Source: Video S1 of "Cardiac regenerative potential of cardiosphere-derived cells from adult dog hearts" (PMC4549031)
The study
The authors grow CDCs from heart tissue of an adult dog and test them in culture and in a mouse model of doxorubicin-induced dilated cardiomyopathy. Bone-marrow mesenchymal stem cells (MSCs) from the same dog are the comparison cells.

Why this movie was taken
It belongs to the tests of what the dog cells secrete. Neonatal rat cardiomyocytes were plated on fibronectin and incubated with serum-free medium (IMDM) conditioned for 3 days by canine CDCs. Companion movies show plain IMDM and MSC-conditioned medium. Single grey panel that looks like transmitted light; no fluorescent marker is mentioned. No label, clock or scale bar is visible in the two frames seen, so the condition rests on the caption and file order. Frame interval, scale and time of filming during incubation are not stated. Many of the 93 frames are repeats (about 27 distinct). The small cross and dropper shape near the centre of the first frame looks like a screen cursor, not part of the sample.

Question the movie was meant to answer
What contractile activity, if any, do the cardiomyocytes show in this medium, and where in the field?

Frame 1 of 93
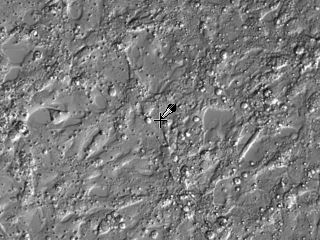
Neonatal rat cardiomyocytes have attached to fibronectin and, with any non-muscle heart cells carried over from the isolation, form a nearly continuous, uneven layer: granular, ridged areas merge without clear borders, and several elongated cells or cell edges run obliquely. The smooth, sharply bounded patches between them are probably gaps of bare substrate, though very thin spread cells could look similar. Small round refractile bodies scattered over the layer may be vacuoles, blebs or remnants of dying cells; without a viability marker they cannot be told apart.

In culture, such myocytes often depolarise spontaneously. Calcium entry triggers further release from the sarcoplasmic reticulum, myofilaments shorten, and reuptake lets them relax. Gap junctions can pass excitation between neighbours, so coupled cells beat together while isolated groups keep their own rhythm. Integrins grip the fibronectin, so a beat should appear as a brief tug on the layer that recoils.

The test is whether cells bathed in CDC-conditioned, serum-free medium contract, and whether they do so locally or together. Secreted factors could support survival, attachment or excitability, but this movie alone cannot separate these. For now the layer is adherent and largely spread; one still frame cannot show whether any cell is beating, and the relief contrast does not resolve sarcomeres.

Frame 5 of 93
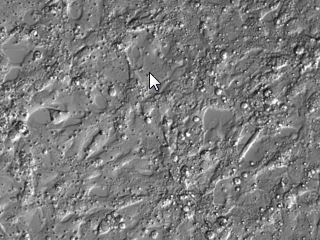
The layer cannot yet be judged for beating, because the cells in this interval are one repeated image: only the screen cursor changed. The myocytes and their neighbours therefore show a single instant, which could be a quiescent layer or one caught between beats. A neonatal myocyte's calcium transient and shortening typically last well under a second, and its adhesions then let it recoil to the same place, so a still of a beating layer at rest looks like a still of a silent one. For the same reason the unchanged outlines say nothing about slower events such as detachment or lasting shortening.

One earlier reading needs narrowing: not every smooth patch is probably bare substrate, because one smooth oval left of centre sits inside a tapered outline and could be a nucleus in a thinly spread cell.

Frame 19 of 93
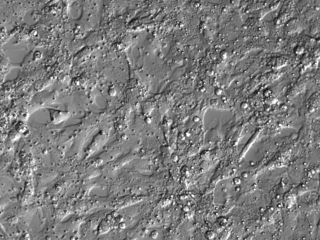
The layer still shows no visible beat, but this rests on only two instants, because the picture stayed frozen until a new image arrived at frame 19. In that image the myocytes and neighbouring cells hold the same outlines and spacing as before, including the tapered cell with the smooth oval and the dark cell edge above it. Two matching states fit quiescent cells, cells caught twice between beats, or a sustained contracture. Brief or weak twitches could easily fall between them. Secreted factors from the CDCs therefore have no contractile effect to explain yet.

With the cursor gone, the broad smooth area it partly covered shows fine ridges running to a sharp lower margin. This is probably a thinly spread cell whose edge is folded or under tension, rather than bare substrate, further weakening the first note's reading of the smooth patches. The ridges were hidden before, so they are not a new response, and a myocyte cannot be told from a fibroblast here.

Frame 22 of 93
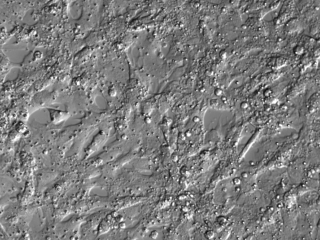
Myocytes across much of the layer shortened at the same instant, the first beat visible here. The strongest pull is in the granular area below centre, between the smooth oval in the flat cell and the rounded cell, where refractile bodies shifted toward the oval's side by less than a tenth of the rounded cell's width. Granular areas in the upper right, along the left side and at the right edge moved in the same image, each in its own direction, while the interiors of the broad smooth cell and the rounded cell held still. A stage shift would carry every cell the same way, so separate groups were probably contracting within one layer.

The likely cause is a calcium transient driving crossbridge cycling in each group. Shared timing across the field suggests that excitation spread from cell to cell; rat cardiac myocytes that make contact in culture do come to beat together (PMC517946). The still, flat cells may be non-muscle cells or well-anchored ones. Recoil has not yet been seen, and one condition alone cannot credit CDC factors.

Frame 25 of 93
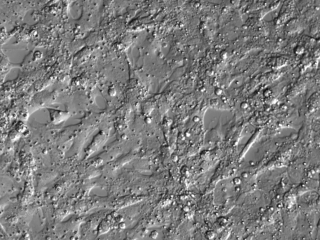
The whole layer relaxed, returning almost exactly to its shape before the beat. Below centre, the refractile bodies moved back away from the smooth oval and the dark creases reopened; the upper right, left side and right edge reversed their own shifts in the same image. The broad smooth cell and the interior of the rounded cell stayed still throughout.

This full reversal makes slow creep or passive settling unlikely and a beat by far the best explanation for frame 22. Underneath, the sarcoplasmic reticulum would be pumping calcium back in and exporters removing the rest, so crossbridges let go and strained adhesions and cytoskeleton pull the cells back. Loose bodies jostling would not reverse together in every part of the field. The rate cannot be judged from one cycle.

Relaxation was as widespread as the shortening, so the activity belongs to a coupled layer rather than one small group. Its dependence on CDC factors is untested here.

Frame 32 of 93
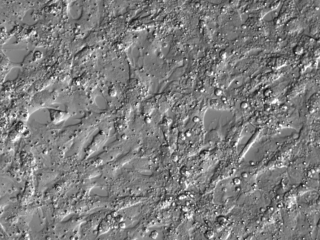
The layer beat a second time, and more strongly. It stayed relaxed through frame 29, which is a genuinely new image, and by frame 32 roughly half of the field had shifted again. The myocytes below centre pulled the refractile bodies back toward the smooth oval by up to about a tenth of the rounded cell's width. The upper right, left side and right edge moved with them, in the same directions as at frame 22 and about a fifth farther overall. The broad smooth cell's interior barely moved.

The same cells pulling along the same lines is what repeated calcium transients would produce in fixed contractile groups held by fixed adhesions. The larger shift need not mean a stronger beat, since each image may catch a different phase of the twitch.

The upper-right movement is as consistent as that below centre, and largely still, flat cells lie between the two. Simple mechanical pull from one group is therefore less likely than electrical coupling, although no electrical signal is recorded. Rate cannot be read from so few samples.

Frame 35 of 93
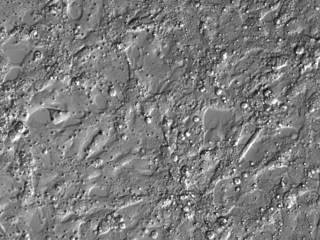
The layer relaxed again everywhere at once, completing a second shorten-and-recoil cycle. Below centre, the refractile bodies moved away from the smooth oval and the dark crease became continuous again toward the rounded cell. The upper right, left side and right edge returned to their resting places in the same image, and the broad smooth cell and rounded cell's outline barely moved.

Two cycles with the same pattern establish spontaneous, repeated beating across the field, and loose bodies drifting can no longer explain it. Relaxation would follow falling cytosolic calcium, mostly through SERCA reuptake and sodium–calcium exchange, with stretched adhesions and cytoskeleton drawing the cells back. The complete return shows no contracture building up. Beat rate still cannot be read.

Because separate groups share both the shortening and the recoil, synchrony at this sampling is well supported. A short conduction delay between them could still hide between images. Nothing here isolates an effect of CDC factors.

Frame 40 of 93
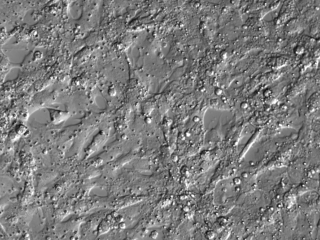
The layer stayed essentially relaxed. The granular areas below centre, in the upper right and along the sides remain within about a tenth of a full beat of their resting positions, so no clear third beat is visible. This could be a pause, or the few distinct images may have missed a brief twitch.

The clearest change is at the far left, where the clump beside the blunt end of the flat, tapered cell rearranged. It altered in successive images, while the tapered cell's edge and the elongated cells to its right held still. A myocyte's tug should have come and gone with the layer's beat, and the clump barely changed during the two earlier beats. The change is therefore more likely slow: a loose or dying cell rocking or blebbing in the medium, or a small cell reshaping. It gives no good evidence for a second pacemaker.

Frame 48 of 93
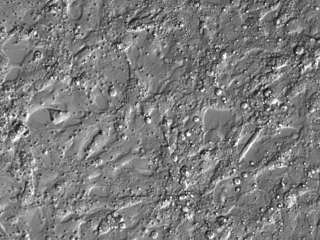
The layer beat a third time. It rested in two further new images, then by frame 48 shifted along the same lines as before, reaching about half the displacement of frame 32 overall. The myocytes below centre moved most, about two-thirds as far as at frame 32, while the upper right moved only about a third as far. This uneven amplitude may mean that the image caught the beat mid-twitch with the upper right slightly behind, as conduction delay between coupled groups could produce, or that fewer cells there contributed.

The rounded cell's inner relief changed, and a bright body inside became more prominent. This began while the layer was still relaxed, so neither a beat nor passive stretch by the neighbouring group explains it well. A moving vacuole or a membrane fold forming over the cell is more likely.

The far-left clump kept the rearranged shape it had at frame 40. The change there was lasting, which weighs against a beating site.

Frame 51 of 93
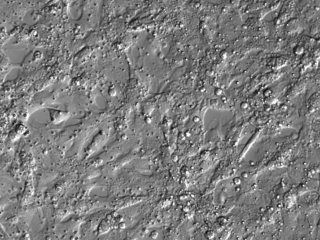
The layer is partway through relaxing from its third beat. The myocytes below centre gave back about half of their shortening, with the refractile bodies along the crease moving back toward the rounded cell. The upper right did not recoil at all, and so every region now sits at about a third of its full-beat displacement. The broad smooth cell stays put, so this is not a shift of the whole field.

The difference in timing is informative. If the upper right was excited slightly later, or its myocytes hold calcium and tension longer, it would still be shortened while the group below centre lets go. The groups then share each beat without being perfectly in step. Only two images sample this beat, so the size of any delay cannot be read.

The rounded cell keeps its altered relief and bright body while the neighbouring group recoils, which argues against passive stretch as their cause. The far-left clump shows no clear change.

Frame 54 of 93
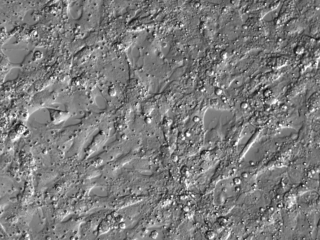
The layer finished relaxing from its third beat. The remaining third of the shortening disappeared from every active area in one image: the bodies below centre returned to their resting spacing from the smooth oval, and the upper right, which had lagged, recoiled by the largest amount. The left side and right edge also returned. The recoil therefore took more than one sampled image this time, unlike the two earlier beats. This may only mean that an image happened to fall within the relaxation. Calcium clearance and the release of strained adhesions would produce the same end shape each time, and the return to it again argues against lasting contracture.

The rounded cell's altered relief and bright body outlast the recoil everywhere, so they are not part of the beat and more likely reflect slow reshaping or a shift in the cell's contents. The far-left clump and the broad smooth cell are unchanged. The late upper-right recoil shows groups that beat together but not in perfect step, rather than independent pacing.

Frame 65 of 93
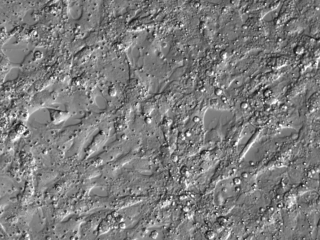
The layer rested through several new images and then began or ended a fourth beat, caught weakly at frame 65. The myocytes below centre shifted along their usual line by about a third of a full beat. The left side and right edge moved by similar fractions, and the upper right by about a quarter. One image cannot say whether this is shortening under way or recoil nearly finished, so the small size need not mean a weaker contraction.

The same spatial pattern at low amplitude is what one conducted calcium transient would give if sampled away from its peak. Twitches that began and recoiled between images could be hidden in the apparent rest before it, so the pause gives no rate and no sign that activity is fading.

The rounded cell's bright body persists and has drifted slightly toward the cell edge facing the beating group. It does so while the layer is at rest, so slow movement of a vacuole or membrane fold explains it better than a twitch. The far-left clump and the smooth cells hold their outlines, so no detachment is visible.

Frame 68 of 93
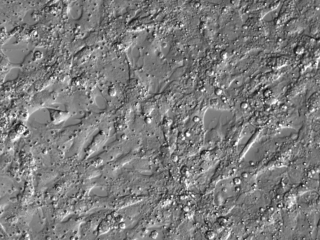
The layer relaxed fully from its fourth beat. Below centre, the refractile bodies moved back away from the smooth oval and the dark crease ran more continuously toward the rounded cell. The upper right, left side and right edge gave up their small displacements in the same image, while the broad smooth cell held still. The shape regained is the usual resting one, as expected if calcium fell, crossbridges detached and strained adhesions drew each group back. The reversal confirms that the small shift at frame 65 was part of a beat rather than drift, though its peak may have fallen between images.

The rounded cell keeps its bright body despite the recoil, which again argues against passive stretch by the neighbouring group. The far-left clump is unchanged. Shortening and recoil again shared one timing across separate groups, which fits conduction through the layer.

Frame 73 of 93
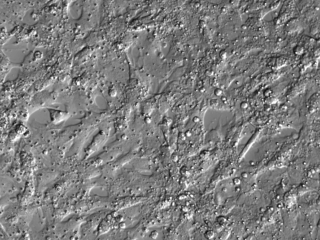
The layer beat a fifth time, as strongly as at frame 32. It held its resting shape in one further new image, then by frame 73 about half of the field had shifted. Below centre, the refractile bodies moved toward the smooth oval by up to about a tenth of the rounded cell's width. The upper right, left side and right edge all reached about nine-tenths or more of their frame 32 displacement, in the same directions. The smooth oval and the broad smooth cell barely moved.

Such close repetition means that the same contractile cells are loaded through the same adhesions each time, and that the weaker beats in between were probably sampled off their peak rather than failing. The layer is not tiring over this stretch. The separate groups again moved in one image, which supports shared excitation.

The rounded cell's bright body is about as prominent as before and lies a little nearer the edge facing the group. It continues its slow drift through beats and rests alike, so independent contraction of that cell is not supported. A CDC-factor effect remains untested by this movie.

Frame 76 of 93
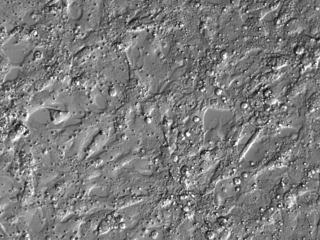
The layer relaxed completely from its fifth beat. Below centre, the refractile bodies moved away from the smooth oval by the same distance they had come, and the dark crease again runs continuously toward the rounded cell. The upper right, the left side and the right edge recoiled fully in the same image. The oval and the broad smooth cell barely moved. As before, calcium clearance would release the crossbridges and let strained attachments pull each group back.

A strong shortening and a full recoil between neighbouring images means that the twitch is brief compared with the sampling, so further beats could be missed entirely. The still, flat cells between the moving groups make direct mechanical pull from one site an unlikely cause of the others' movement.

The rounded cell keeps its bright body at the same prominence, so its relief still does not follow the beat. Activity is repeated and field-wide, with no rate in real time.

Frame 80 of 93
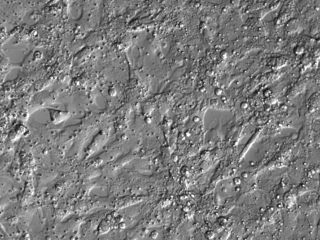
The layer stayed relaxed at first, then shifted slightly at frame 80, probably the beginning or tail of a sixth beat. The myocytes below centre, the upper right, the left side and the right edge all moved along their usual lines, but only by about a sixth of a full beat. By eye this is close to invisible; the shared direction in separate groups is what marks it as contraction rather than flicker. A conducted calcium transient sampled near its start or end would look like this, and so would a genuinely weak beat. Without recoil in view, a small slow drift cannot be ruled out.

The smooth oval and the broad smooth cell keep their places, and the far-left clump shows no clear movement of its own. The rounded cell's bright body remains near the edge facing the group. No group fires alone here, which again favours shared excitation over independent pacing.

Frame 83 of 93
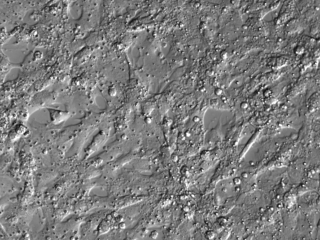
The layer returned to rest. The small shift seen at frame 80 disappeared from the groups below centre, in the upper right and at both sides together, and the resting shape matches the one held after the fifth beat. This reversal supports a sixth beat caught near its start or end, although its peak was not seen. Resting calcium would now be too low to keep crossbridges engaged, and the adhesions hold each group at its usual length.

The captured beats at frames 65, 73 and 80 are spaced fairly evenly in frame number, which would suit a layer driven by one pacemaking region. With images this sparse, a faster rhythm could give the same spacing, and no real-time rate follows.

The broad smooth cell and the far-left clump hold their shapes, and the rounded cell's bright body persists near the edge facing the group. No site fires separately. The activity is repeated and shared across the layer, and this movie alone still cannot credit it to CDC factors.

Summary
Neonatal rat cardiomyocytes, probably mixed with non-muscle heart cells, form a nearly continuous layer attached to fibronectin. In such myocytes, spontaneous depolarisation admits calcium, the sarcoplasmic reticulum releases more, and crossbridges shorten the cell. Calcium clearance then lets strained adhesions and cytoskeleton pull it back. The movie shows only displacement, so these steps are inferred.

The picture is frozen until frame 19. The layer then beats across the field: strongly at frames 22, 32 and 73, at about half strength at 48 (still partly shortened at 51), at about a third at 65 and at about a sixth at 80. It returned to the same resting shape at frames 25, 35, 54, 68, 76 and 83. Granular areas below centre, in the upper right, along the left side and at the right edge moved in the same images, each along its own direction, while several flat, smooth cells between them stayed nearly still. The largest shifts were about a tenth of the rounded cell's width. No detachment or lasting contracture appeared.

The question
Answered for this field, except for rate. The cardiomyocytes contract spontaneously and repeatedly over roughly half of the field at the strongest beats, most strongly below centre, and the separate groups beat together at this sampling. Shared excitation is the likely reason; rat cardiac myocytes brought into contact in culture synchronise (PMC517946). The captured beats fit an even spacing of about eight file frames, with two unseen, but that regularity is not established, faster rhythms could alias to it, and real time is unknown.

In the companion movies, the layer in plain IMDM shows no field-wide beat, and the one in MSC-conditioned medium shows a single brief one, at its frame 59. The contrast agrees with a benefit of CDC-conditioned medium. However, each condition is one field, sampling is sparse, and the CDC-medium cells look more spread and confluent. Better survival, attachment or coupling could explain the beating as well as a direct effect on excitability.

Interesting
1. At frame 48 the upper right had moved less than the group below centre; at frame 51 it held while that group recoiled. This could be conduction delay or a longer twitch. Confidence that the beat is shared is high; confidence in the lag is low to moderate. Fast calcium or voltage imaging, followed by connexin 43 and troponin staining of the same field, would show its cause.

2. The rounded cell gained a bright internal body from about frame 43. It stayed prominent to the end, drifting slowly toward the cell edge that faces the beating group. It does not follow the beats, so it may be a vacuole, a bleb or a membrane fold. Confidence in the change is high, in its identity low. Membrane and viability dyes with focal stacks could test this.

3. The far-left clump rearranged between about frames 32 and 40 and kept its new shape. This favours a loose, dying or reshaping cell over a second pacemaker. Confidence is moderate. A death marker with calcium imaging would decide.

